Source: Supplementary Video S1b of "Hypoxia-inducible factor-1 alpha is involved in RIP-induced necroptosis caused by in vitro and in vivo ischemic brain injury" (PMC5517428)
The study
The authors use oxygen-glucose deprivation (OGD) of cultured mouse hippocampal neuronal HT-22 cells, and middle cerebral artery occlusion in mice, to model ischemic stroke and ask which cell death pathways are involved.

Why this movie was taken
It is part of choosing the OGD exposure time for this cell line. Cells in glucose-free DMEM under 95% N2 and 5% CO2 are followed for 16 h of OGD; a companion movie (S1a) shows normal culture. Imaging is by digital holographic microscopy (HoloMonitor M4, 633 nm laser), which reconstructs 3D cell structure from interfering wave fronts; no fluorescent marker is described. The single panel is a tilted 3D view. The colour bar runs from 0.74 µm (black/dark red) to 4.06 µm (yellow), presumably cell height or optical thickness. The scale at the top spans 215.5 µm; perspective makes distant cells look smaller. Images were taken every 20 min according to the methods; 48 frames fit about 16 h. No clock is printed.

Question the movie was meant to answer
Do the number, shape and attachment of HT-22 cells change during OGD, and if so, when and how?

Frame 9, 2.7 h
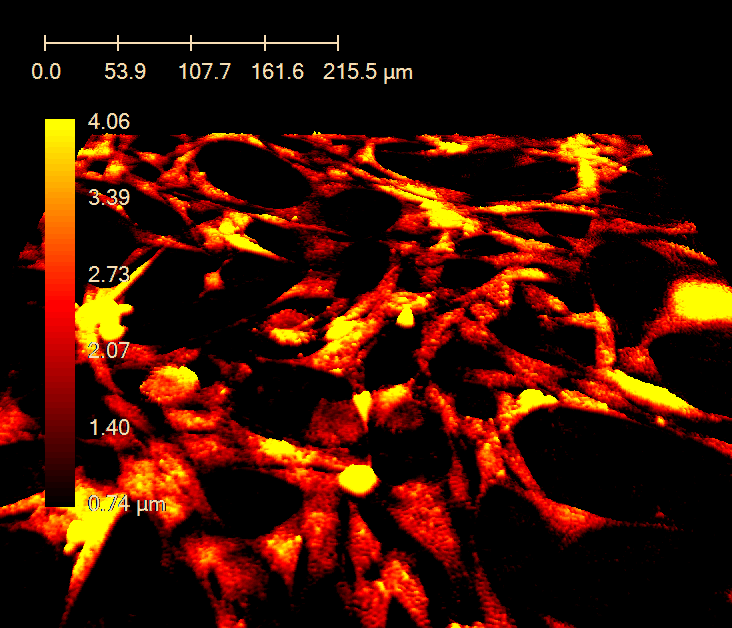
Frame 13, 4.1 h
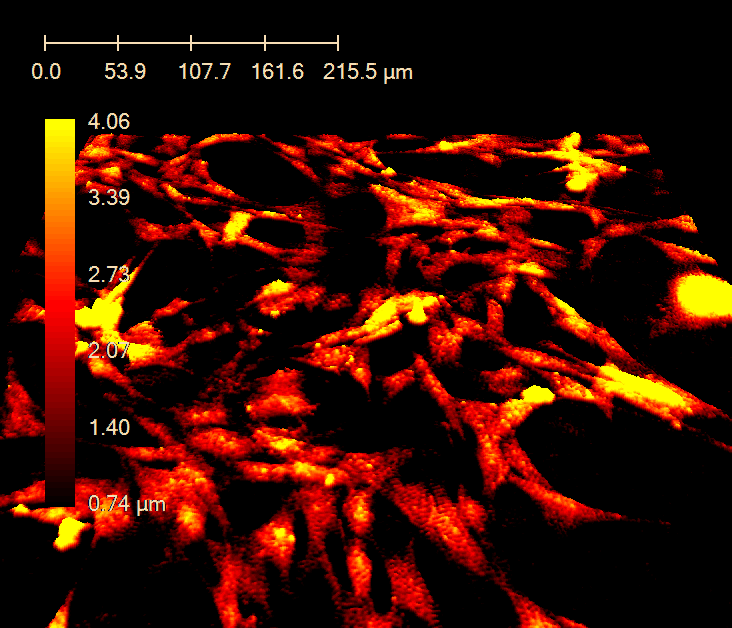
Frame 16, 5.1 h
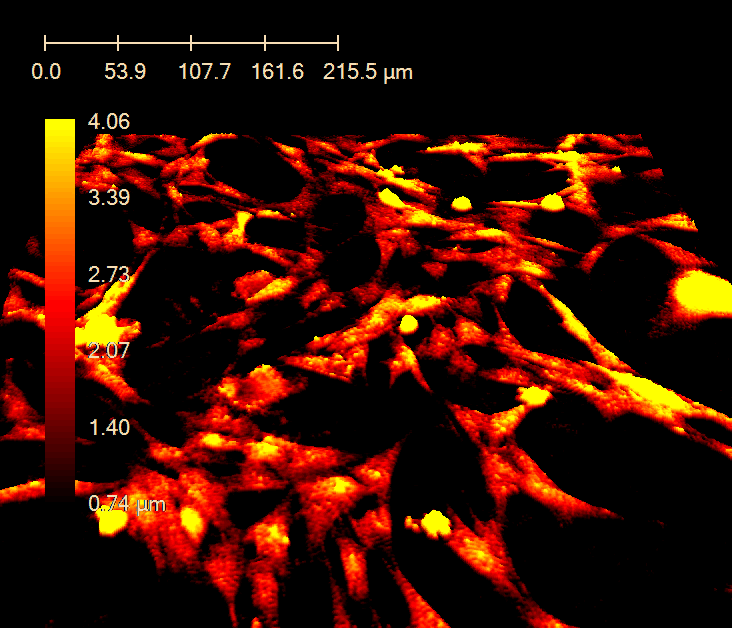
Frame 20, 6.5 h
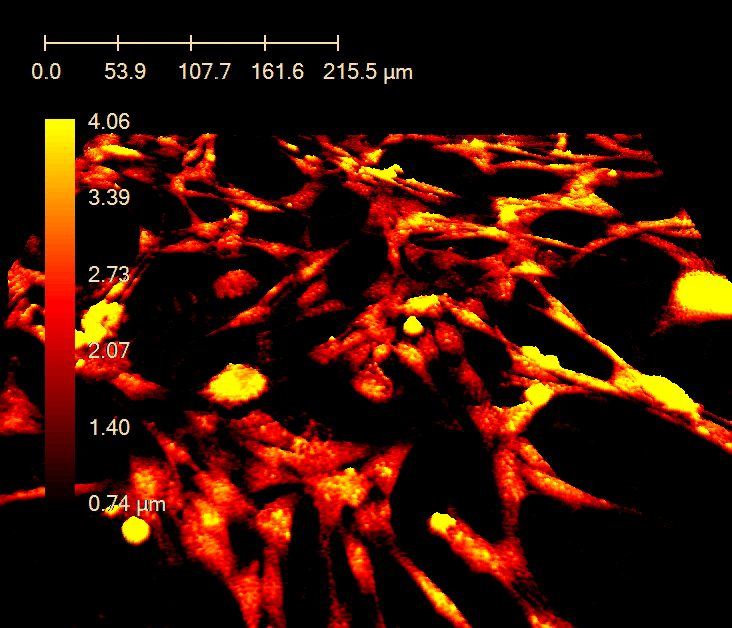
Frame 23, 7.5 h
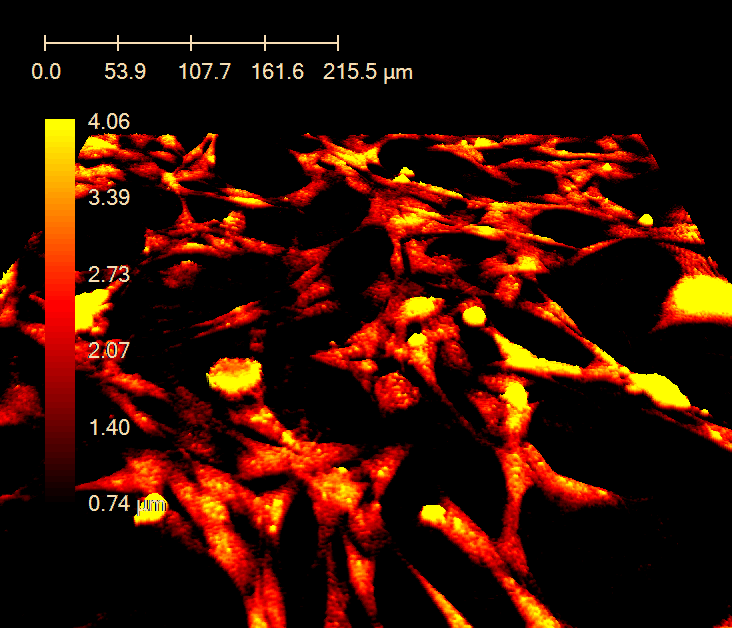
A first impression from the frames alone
The fate of rounded cells changes: early ones cleave and respread, later ones stay round for hours. Seen: cells that round at 2.7 h and 4.4 h are two-lobed within about 20-40 min and flat daughters soon after. The cell at 4.4 h is two balls at 4.8 h and low spreading cells at 5.1 h. From about 9.5 h a ball beside the central strand stays compact to 16.0 h (about 6.5 h) without clear cleavage, and a thick body in the cluster stays thick from about 6.5-7 h. Established: normal mitosis lasts roughly an hour, and both spindle assembly and cleavage need ATP. Inference: OGD may not simply block entry into mitosis. Some cells may enter and then fail to exit, which would make persistent rounding a mitotic-arrest phenotype and not early death. Simple weak attachment is the main rival.

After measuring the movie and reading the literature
Long-lived round cells were round from early on
In one movie of oxygen- and sugar-starved cells, four round cells split normally by 7.8 hours, but the two clearest balls that stay round for hours were already there in the first hours, so the movie does not show late cells beginning division and getting stuck.

What cannot be tested comes first: nothing in this movie shows nuclei or death, so whether any ball is mitotic is unknown. What can be tested is when the long-lived balls became round, and that goes against the claim.

Starved HT-22 cells do divide early. Four rounded cells became two adjoining balls at 3.4, 4.8, 6.1 and 7.8 h, after only one or two frames as a ball, and most daughters flattened soon after. I found no unambiguous cleavage afterwards. In normal culture clear divisions continue late, for example in frames 34-43. This fits the falling growth curve in Fig. 1b.

The ball beside the central strand, said to appear at 9.5 h, is much older. Isolated tracking holds it from 3.1 h to the end, and backward linking follows a bright body there to frame 2, with less certainty before frame 11. Near 9 h the cell beneath it pulls away and exposes it. The small cluster ball is tracked from 4.8 h and seen earlier. So these two balls coexist with dividing cells, and a cell that rounded at 7.1 h still divided.

Some evidence points the other way. The thick cluster body does change from elongated to compact at 7-8 h, as the first reader noted, but it stays within the cluster, dims for a while and is never an isolated ball. Another body appears at 9.2 h where an elongated cell collapsed, becomes lobed, and stays thick. Long tracks are also somewhat commoner in OGD than in control after the first four hours, on small numbers. I inspected the eight other long tracks that begin after 4 h: none is a clear spread cell that becomes an isolated ball and stays.

Persistence is not special to OGD: in the control a compact object stays put for 41 of 48 frames. The persistent bodies are most likely dead or loosely attached cells or remnants; this is inference.

The paper shows the strands and the central cluster in Fig. 1a and Fig. S1b and reports flotation and sparseness, but does not follow single round cells in what I read. Anoxia holds metaphase in worm embryos; three hours of extreme hypoxia hardly hindered human cells in G2 or mitosis.

Verdict, for one unreplicated movie: early cleavage and persistent balls are seen, a change of fate with time is not established, and mitotic arrest is unsupported.

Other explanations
1. Late mitotic arrest (the reader's idea), about 4%. FOR: no clear cleavage after 7.8 h; two ambiguous bodies (thick cluster body, T6). AGAINST: 0 of 8 late long tracks is a clear new isolated ball; the named strand ball is old. Untested: nuclear state. 
2. Mitotic arrest from the first hours, about 4%. FOR: long lifetime. AGAINST: neighbours divide normally at the same time. 
3. Tracking or display error, about 12%. FOR: touching saturated objects can be mislinked before frame 11. AGAINST: tracks are isolated and clear later. 
Within the leading account: dead cells or remnants (about 60%; viability falls in the paper; no PI here) against loosely attached living cells (about 40%; S2b round cells give way to spread ones, a check, and the paper says cells re-adhere; but that is another culture and new growth may replace them).

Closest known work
Nearest opened: PMC1343549, C. elegans embryos in anoxia: more metaphase blastomeres (35.9% vs 20.2%) and no anaphase after 30 min. Same: oxygen loss can hold metaphase. Differs: embryo, nuclear markers, fast arrest; here HT-22 cells still cleave up to 7.8 h. 
PMC2010604 (opened, passages): human NHIK 3025 cells, 3 h extreme hypoxia; G2/mitosis only slightly inhibited, S phase strongly. Agrees with early cleavages; no rounding movies. 
PMC6468687 (opened, passages): holographic microscopy of poisoned HeLa/Vero; rounder, thicker cells and fewer divisions, read as apoptosis or detachment. 
PMC8124716 (opened, passages): review of hypoxia and cell cycle; nothing on rounding fate found. 
PMC5517428 (opened): source. 
PMC7286819 (not opened, abstract only): p53-dependent arrest in glucose deprivation. 
Left as new: nothing beyond a description of four cleavages and a few persistent balls in one movie.

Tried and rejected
Compact-object counts: OGD falls from 35 to 4-13, does not separate balls from thick cells. Lifetimes by onset block: no steady late rise, but control linking is weaker because cells move more, and OGD exceeds control in later blocks. Cleavage detector: 4 of 10 OGD hits clear on inspection; many control hits false, only 24 of 47 viewed, so totals are not rates. Clear control divisions include frames 34-35, 36-37, 38-39 and 42-43. S2b lifetimes (29% at least 7 frames) start from already round cells, so they do not test late entry. Scoring was unblinded, by one observer. S3a-c not opened.

